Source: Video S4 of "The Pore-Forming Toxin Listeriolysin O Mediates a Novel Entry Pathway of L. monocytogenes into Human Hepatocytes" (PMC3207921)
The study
The authors use the human hepatocyte cell line HepG2 to examine what listeriolysin O (LLO), a pore-forming toxin secreted by the bacterium Listeria monocytogenes, does to host cells. Purified toxin is used here; no bacteria are present.

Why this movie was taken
It belongs to a live-cell test of plasma membrane integrity at 37°C, pH 7.4, in calcium-free buffer. The medium contains 4 µM ethidium homodimer, a dye that does not cross intact membranes, is weakly fluorescent in solution and brighter when bound to nucleic acids (shown in orange). Single fluorescence panel, 100X objective; Video S3 is the phase-contrast movie of the same condition. The label reads "Calcium Free" at first and "Calcium Free +LLO" later. According to the methods, 0.5 nM LLO was added 10 min after recording began. Images were reportedly taken every 10 s for about 38 to 40 min, but the file has only 115 frames, so the interval per frame is uncertain. There is no printed clock or scale bar.

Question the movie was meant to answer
Does the dye signal in the cells change during the recording, before or after the toxin is added, and if so when and where?

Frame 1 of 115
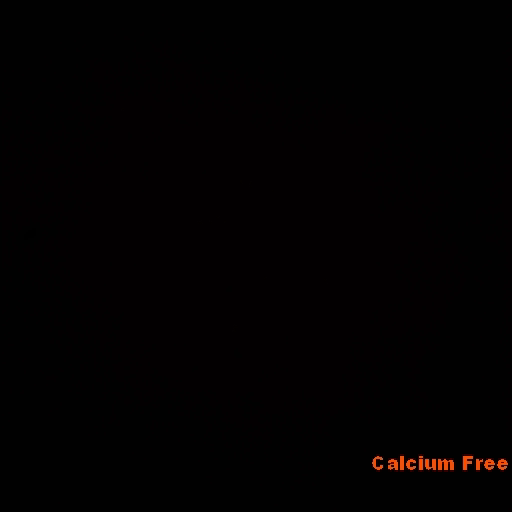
The HepG2 cells appear to be keeping ethidium homodimer out: no nucleus or cytoplasm stands out from the dark field, while the label still reads "Calcium Free", before toxin. Each hepatocyte is bounded by a lipid bilayer that this large, highly charged dye cannot cross, so the nucleic acids that would brighten it, nuclear DNA and the RNA of nucleoli and cytoplasm, stay out of reach. A cell already dead or torn should show a bright nucleus, and none is visible here. Darkness alone does not reveal where the cells lie, and a display scaled for later bright signal could hide a faint leak; the phase-contrast companion movie is what would show the cells.

From other work, LLO monomers bind membrane cholesterol, assemble into rings or arcs and insert as β-barrel pores tens of nanometres wide, ample for this dye. Cells normally answer such wounds with repair triggered by calcium flowing in through the pores, involving exocytosis, endocytosis or shedding of damaged membrane. The calcium-free buffer should largely remove that trigger, although LLO itself does not need calcium to form pores. The experiment therefore asks whether subnanomolar toxin lets dye in when repair is handicapped, and whether calcium-free medium alone makes the membranes leak.

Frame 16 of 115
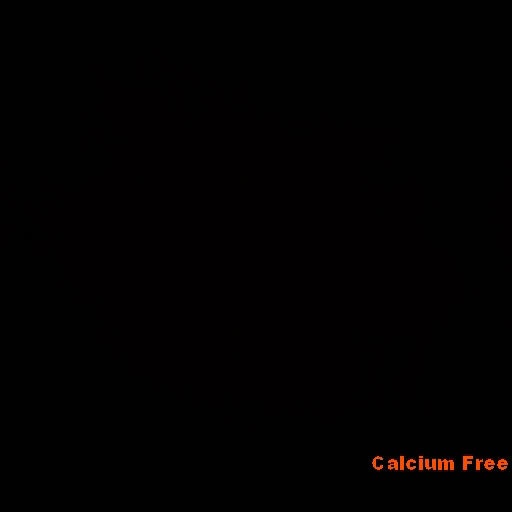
The HepG2 cells go on excluding ethidium homodimer through frame 16, with no nucleus or cytoplasm brightening anywhere while the label still reads "Calcium Free". This turns the single starting view into a short baseline: over this stretch, withdrawing extracellular calcium has not by itself opened the plasma membrane enough for visible dye entry. That is a useful control, because low calcium is known from other work to loosen cadherin-based contacts between epithelial cells, yet loosened contacts need not breach the bilayer of each cell, and only a breach would bring the dye to RNA and DNA. Because bound dye is largely retained on nucleic acids, even a slow leak should accumulate rather than come and go, so the steady darkness argues against a substantial one, though one below the display threshold would be missed. Membrane repair is not yet being tested, since no toxin has been added.

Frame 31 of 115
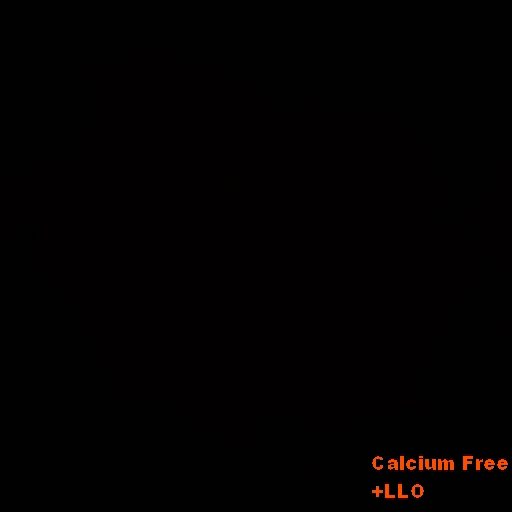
The HepG2 cells have just met listeriolysin O and still exclude ethidium homodimer: the label gains "+LLO" between frames 29 and 31, and no nucleus or cytoplasm has clearly brightened. The pre-toxin baseline therefore ends with no convincing dye entry in calcium-free buffer. A trace of signal near the middle of the field sits at the detection limit, fluctuates and was already there before the label changed, so it cannot be credited to the toxin.

If the label marks the stated 10-minute addition, frames are about 20 s apart, which also fits a 38-minute recording, so the cells have had well under a minute of toxin. Darkness this early is expected: at 0.5 nM, LLO must probably still mix, diffuse to the cells, bind cholesterol and gather enough monomers to form pores, and then dye must accumulate on RNA and DNA. It says nothing yet about resistance or repair.

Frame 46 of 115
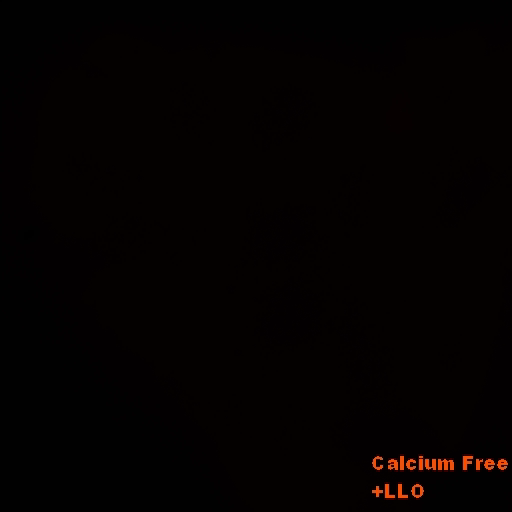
The HepG2 cells are beginning to let ethidium homodimer in, the first sign that listeriolysin O has perforated their plasma membranes. A barely detectable glow lifts off the baseline at about frame 37, first noticeable toward the island's periphery, and by 40 the whole island stands out while the surroundings stay dark; patches are plainer by 43, and by 46 the island is filled. That shape argues against a general rise in background dye, and the steady gain exceeds the earlier flicker. At roughly 20 s per frame the lag after toxin is only about 2 minutes, which would have to cover binding, pore assembly and detectable dye accumulation.

The glow is diffuse, with no bright nucleus. The rounded areas that stay darker coincide with nuclei in the phase-contrast companion of the same cells, so dye is probably reaching cytoplasmic RNA first. In that companion, small blebs also form along the island's margin over this interval, an independent sign of membrane injury. Because the signal barely clears the display threshold, its apparent spread probably reflects many cells brightening gradually rather than damage passing from cell to cell.

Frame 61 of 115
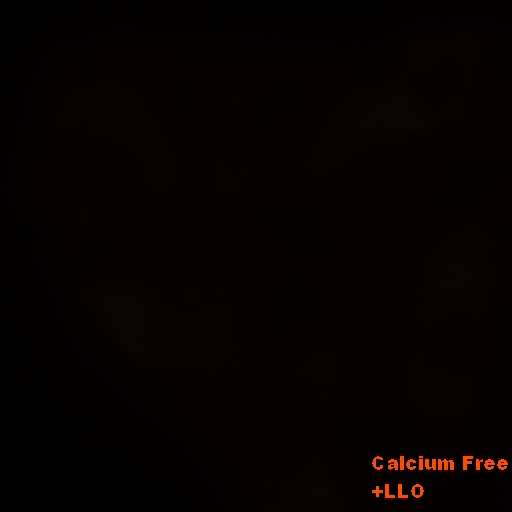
The HepG2 cells keep taking up ethidium homodimer, which strengthens the case that listeriolysin O has perforated them. The island's glow nearly doubles from frame 46 to 61, now roughly 10 minutes after toxin at about 20 s per frame. The cytoplasm of a cell at the far corner of the island is already the brightest at about frame 46 and stays so; further patches emerge at separate places around frames 51 to 53, then persist and widen, so this is accumulation rather than flicker. Uptake thus involves the whole island but unevenly, perhaps because cells differ in pore number, RNA content or thickness.

The brighter zones curve around darker, rounded areas that match nuclei in the phase-contrast companion, so the dye is staining cytoplasm, presumably its RNA, with little nuclear DNA staining yet. The shrinking dark areas at frame 46 therefore reflected the display threshold rather than nuclei filling. In the companion, small margin blebs grow into broad, clear, organelle-free bulges during this interval, so the island's slightly wider outline may be partly real swelling as well as blur. The signal shows no plateau, so nothing here indicates effective resealing, though retained dye could hide brief repair.

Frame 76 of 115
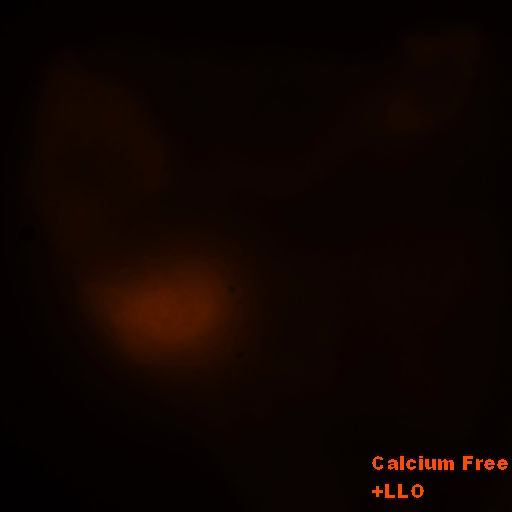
One HepG2 cell at the island's edge has begun taking up ethidium homodimer much faster than its neighbours, so its plasma membrane is probably now heavily perforated by listeriolysin O. Its signal overtakes the rest by about frame 64, turns sharply upward around frame 66, roughly 12 minutes after toxin at about 20 s per frame, and climbs steeply through frame 76. The cell across the island, whose cytoplasm had been the brightest until then, keeps rising more gradually, and a second cell along the leader's edge stands out from about frames 68 to 70; much of the faint rise right beside the leader is its own out-of-focus glow. Toxin should reach all of them, so the spread probably reflects differences in pore number, membrane cholesterol or residual repair.

Within the leading cell, the outer cytoplasm brightens first, then by about frame 74 the peak moves into the rounded nucleus, which the phase-contrast companion shows at that place. This suggests cytoplasmic RNA staining followed by nuclear staining. In the companion the cell keeps a broad margin bleb but does not round up, so rounding is an unlikely cause of the shift. The second cell still surrounds a dimmer nucleus, fitting an earlier stage.

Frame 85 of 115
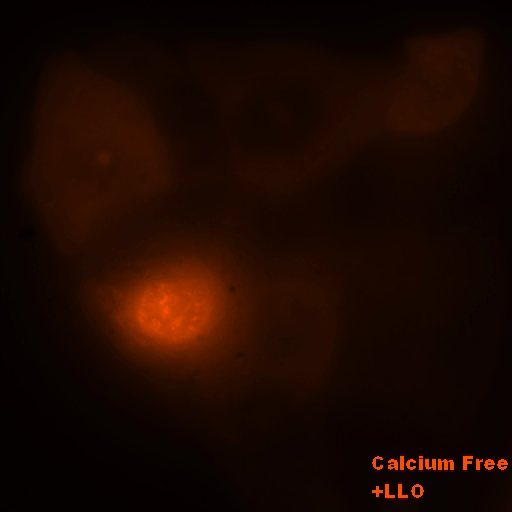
The leading HepG2 cell has now stained its nucleus strongly. From about frame 79 its rounded nucleus resolves into a mottled body with bright clumps, which brightens through frame 85, about 18 minutes after toxin at roughly 20 s per frame. This supports dye moving from cytoplasmic RNA to nuclear DNA; the clumps are probably dense chromatin or nucleoli, although a focus change could have sharpened them.

The second cell along that edge repeats the earlier stage: its cytoplasm fills while a small spot emerges inside the darker nucleus at about frame 79 and brightens steadily. The spot lies on a dense, dark nucleolus visible in the phase-contrast companion well before any dye reached it, so nucleolar RNA is binding dye before the surrounding chromatin visibly fills. The nuclear envelope is therefore not excluding the dye, and cytoplasmic RNA may be capturing much of the early supply.

Other cells are brightening too, including the leader's inner neighbour, whose own outline and darker nucleus argue against mere glare. The wedge-shaped cell squeezed between the leader and the second cell is an exception: it stays a dark band, with no uptake distinguishable from its neighbours' glow. Timing or rate differs widely between cells, and there is no sign of effective resealing in those filling.

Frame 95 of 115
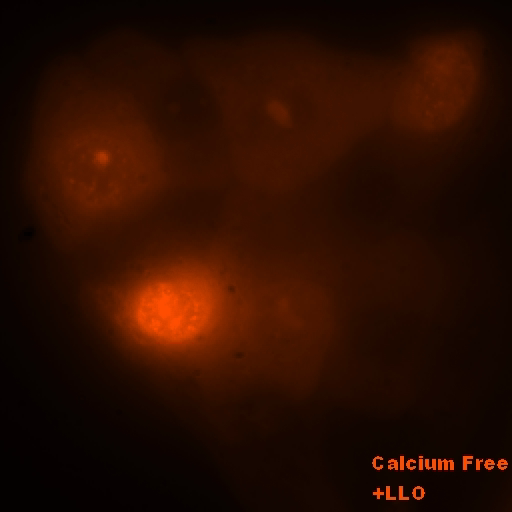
The HepG2 cells are now repeating the leading cell's staining sequence at different times, as expected if listeriolysin O is letting ethidium homodimer into each one independently. In the second cell the nucleolus brightens steadily, and from about frames 90 to 92 speckles appear around it, more clearly toward the nuclear rim. Chromatin is probably binding dye now, with the rim perhaps reflecting dense peripheral heterochromatin. The cell across the island has progressed further, into a mottled, oval nucleus.

A cell between these two is earlier in the sequence: an elongated body brightens within its still-dark nucleus as its cytoplasm fills, matching the elongated nucleolus seen there in phase contrast. The cell beside it, still dark overall, gains one faint spot on a phase-dark nucleolus, and the leader's inner neighbour gains a faint nuclear spot too. The wedge-shaped cell beside the leader remains dark.

As its nucleus fills, the second cell's cytoplasm stops brightening from about frame 91, even though glow from neighbours keeps rising. Dye may be shifting to DNA, or RNA leaking out. The leader's nucleus peaks around frame 92 and then slips slightly. Part of it is at the display ceiling, but its unsaturated parts also stop rising, so the levelling is real in the image, though its cause is not shown.

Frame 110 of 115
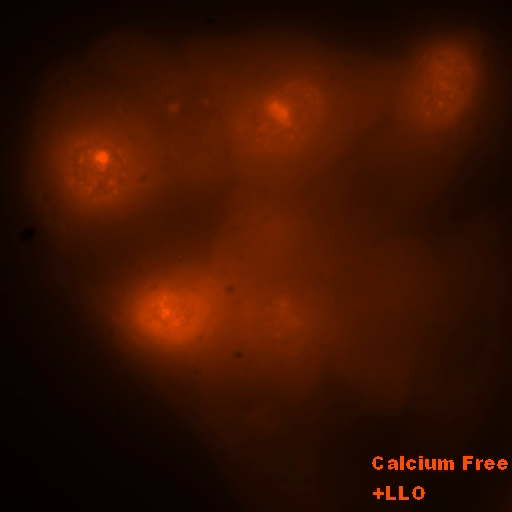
Listeriolysin O is probably still letting ethidium homodimer into more HepG2 cells, now about 26 minutes after toxin at roughly 20 s per frame. The cell between the second cell and the one across the island now repeats the sequence: its elongated nucleolus brightens, then from about frames 100 to 103 the dark nucleus around it fills with fine speckles. That order again fits nucleolar RNA staining before chromatin. In the cell beside it the first nuclear spot strengthens and a second joins it from about frame 100, matching two nucleoli in phase contrast, as its dark nucleus fades into the rising glow. Cells in the island's interior brighten diffusely. The wedge-shaped cell beside the leader still lacks a stained nucleus, yet in the companion it puts out a large round bleb from about frame 108.

The leader's nucleus, by contrast, loses about a fifth of its signal between frames 92 and 106 and its edge blurs, then holds level through 110. Its cytoplasm dims as well. Resealing would not by itself remove bound dye, so the cell may be losing RNA or DNA, or its chromatin loosening; bleaching or local movement out of focus could also explain it. The second nucleus stays crisp, arguing against a field-wide focus shift.

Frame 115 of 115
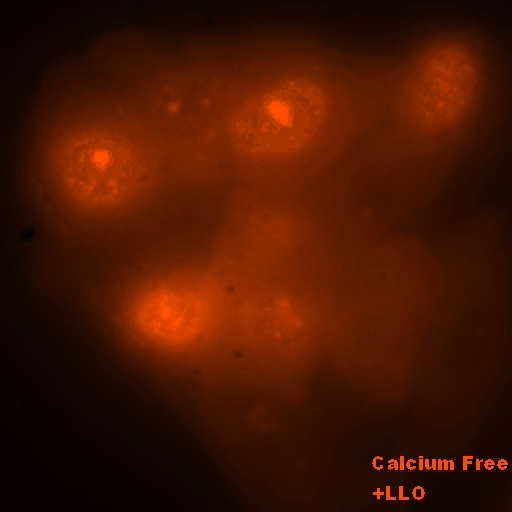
Listeriolysin O-exposed HepG2 cells are still accumulating ethidium homodimer as recording ends, about 28 minutes after toxin at roughly 20 s per frame. The cell between the second cell and the one across the island fills its nucleus further around a brightening nucleolus. The two-spotted cell and the leader's inner neighbour gain brighter nuclear spots, and interior cells glow more while areas well outside the island stay dark. Uptake has not visibly plateaued, so effective resealing is not evident. The wedge-shaped edge cell still shows no stained nucleus, although in phase contrast its round bleb keeps swelling, so bleb growth and strong dye uptake need not coincide.

The leader's nucleus brightens again, by about 15% in five frames. Every stained cell speeds up at the same moment, so the rebound may share a common cause, such as illumination or sampling interval, rather than report a change in that one cell.

Overall, dye stayed out before toxin, then entered cells at different rates, staining cytoplasm before nuclei. The companion toxin-free recording in calcium-free buffer shows no such filling over the same number of frames, so perforation by LLO is the best reading. This movie alone cannot show how much calcium-dependent repair would have helped.

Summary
HepG2 plasma membranes normally keep ethidium homodimer away from RNA and DNA. From other work, LLO binds membrane cholesterol and assembles into pores wide enough to admit the dye, and calcium-free conditions raised LLO's permeabilizing effect about 2.5-fold in another cell type while blocking vesicle shedding (PMC6203718). Times assume about 20 s per frame, with toxin added near frame 30.

The cells stayed dark for the 10-minute baseline. A faint, island-wide glow lifted off about 2 minutes after toxin (frame 37) and filled the island by frame 46. One edge cell accelerated at about 12 minutes (frame 66) and had a strongly stained, mottled nucleus by about 18 minutes (frame 85). Other cells followed separately: cytoplasm filled first, then in several a nucleolus brightened before the surrounding chromatin. By about 28 minutes (frame 115) several nuclei were stained and interior cells were still brightening, while one edge cell never stained visibly. The phase-contrast companion shows the same cells blebbing and swelling at their margins after toxin. Effective resealing was not evident, although retained dye could hide brief repair.

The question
Yes, the dye signal changes, and only after toxin is there a convincing rise. Frames 1 to 36 show no clear uptake; the trace near frame 31 predates the label change. Diffuse cytoplasmic signal begins at about frame 37, is plain by 43 to 46, rises steeply in one edge cell from frame 66, and reaches nuclei from about frames 74 to 79 (frames 76, 85, 95 and 115).

The movie answers when and where clearly in frames, but only approximately in minutes. Its toxin-free companion in the same buffer (Video S2) keeps its cells at background for all 115 frames, so calcium-free injury alone is an unlikely cause, provided the two movies are displayed alike. Cells given LLO without the dye (Video S5) also bleb, so the dye is not needed for injury. With calcium not removed (Video S6) the island keeps a ruffling, compact margin, but that movie is phase contrast only, so the contribution of repair to dye exclusion cannot be measured here.

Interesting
1. Dye stains cytoplasm, then nucleoli, then chromatin (frames 79 to 115). Cytoplasmic RNA may capture early dye, while compact chromatin binds it slowly. The order is clear in two cells, and a third has stained nucleoli without clear chromatin yet; the spots coincide with phase-dark nucleoli of the same cells. That RNA is the target is likely but not shown. Test with RNase treatment of permeabilized cells and a nucleolar reporter.

2. Neighbouring cells differ by many minutes. The first strong uptake is at the island's edge, yet the wedge-shaped cell beside it, also touching the edge, is still dark at frame 115. Pore number, accessible cholesterol, exposed membrane or calcium-independent repair could differ. Asynchrony is certain; edge position alone does not explain it. Test across many islands with labelled LLO and a cholesterol probe.

3. The leading cell moves from slow to steep uptake (frames 61 to 76), after clear blebs have formed along its margin. Pores may accumulate past a threshold, or the membrane may fail more generally. The acceleration is clear and the cell does not round up; its cause is unknown. Test with calibrated, unsaturated confocal imaging, toxin washout, and size-graded dyes alongside a membrane marker.

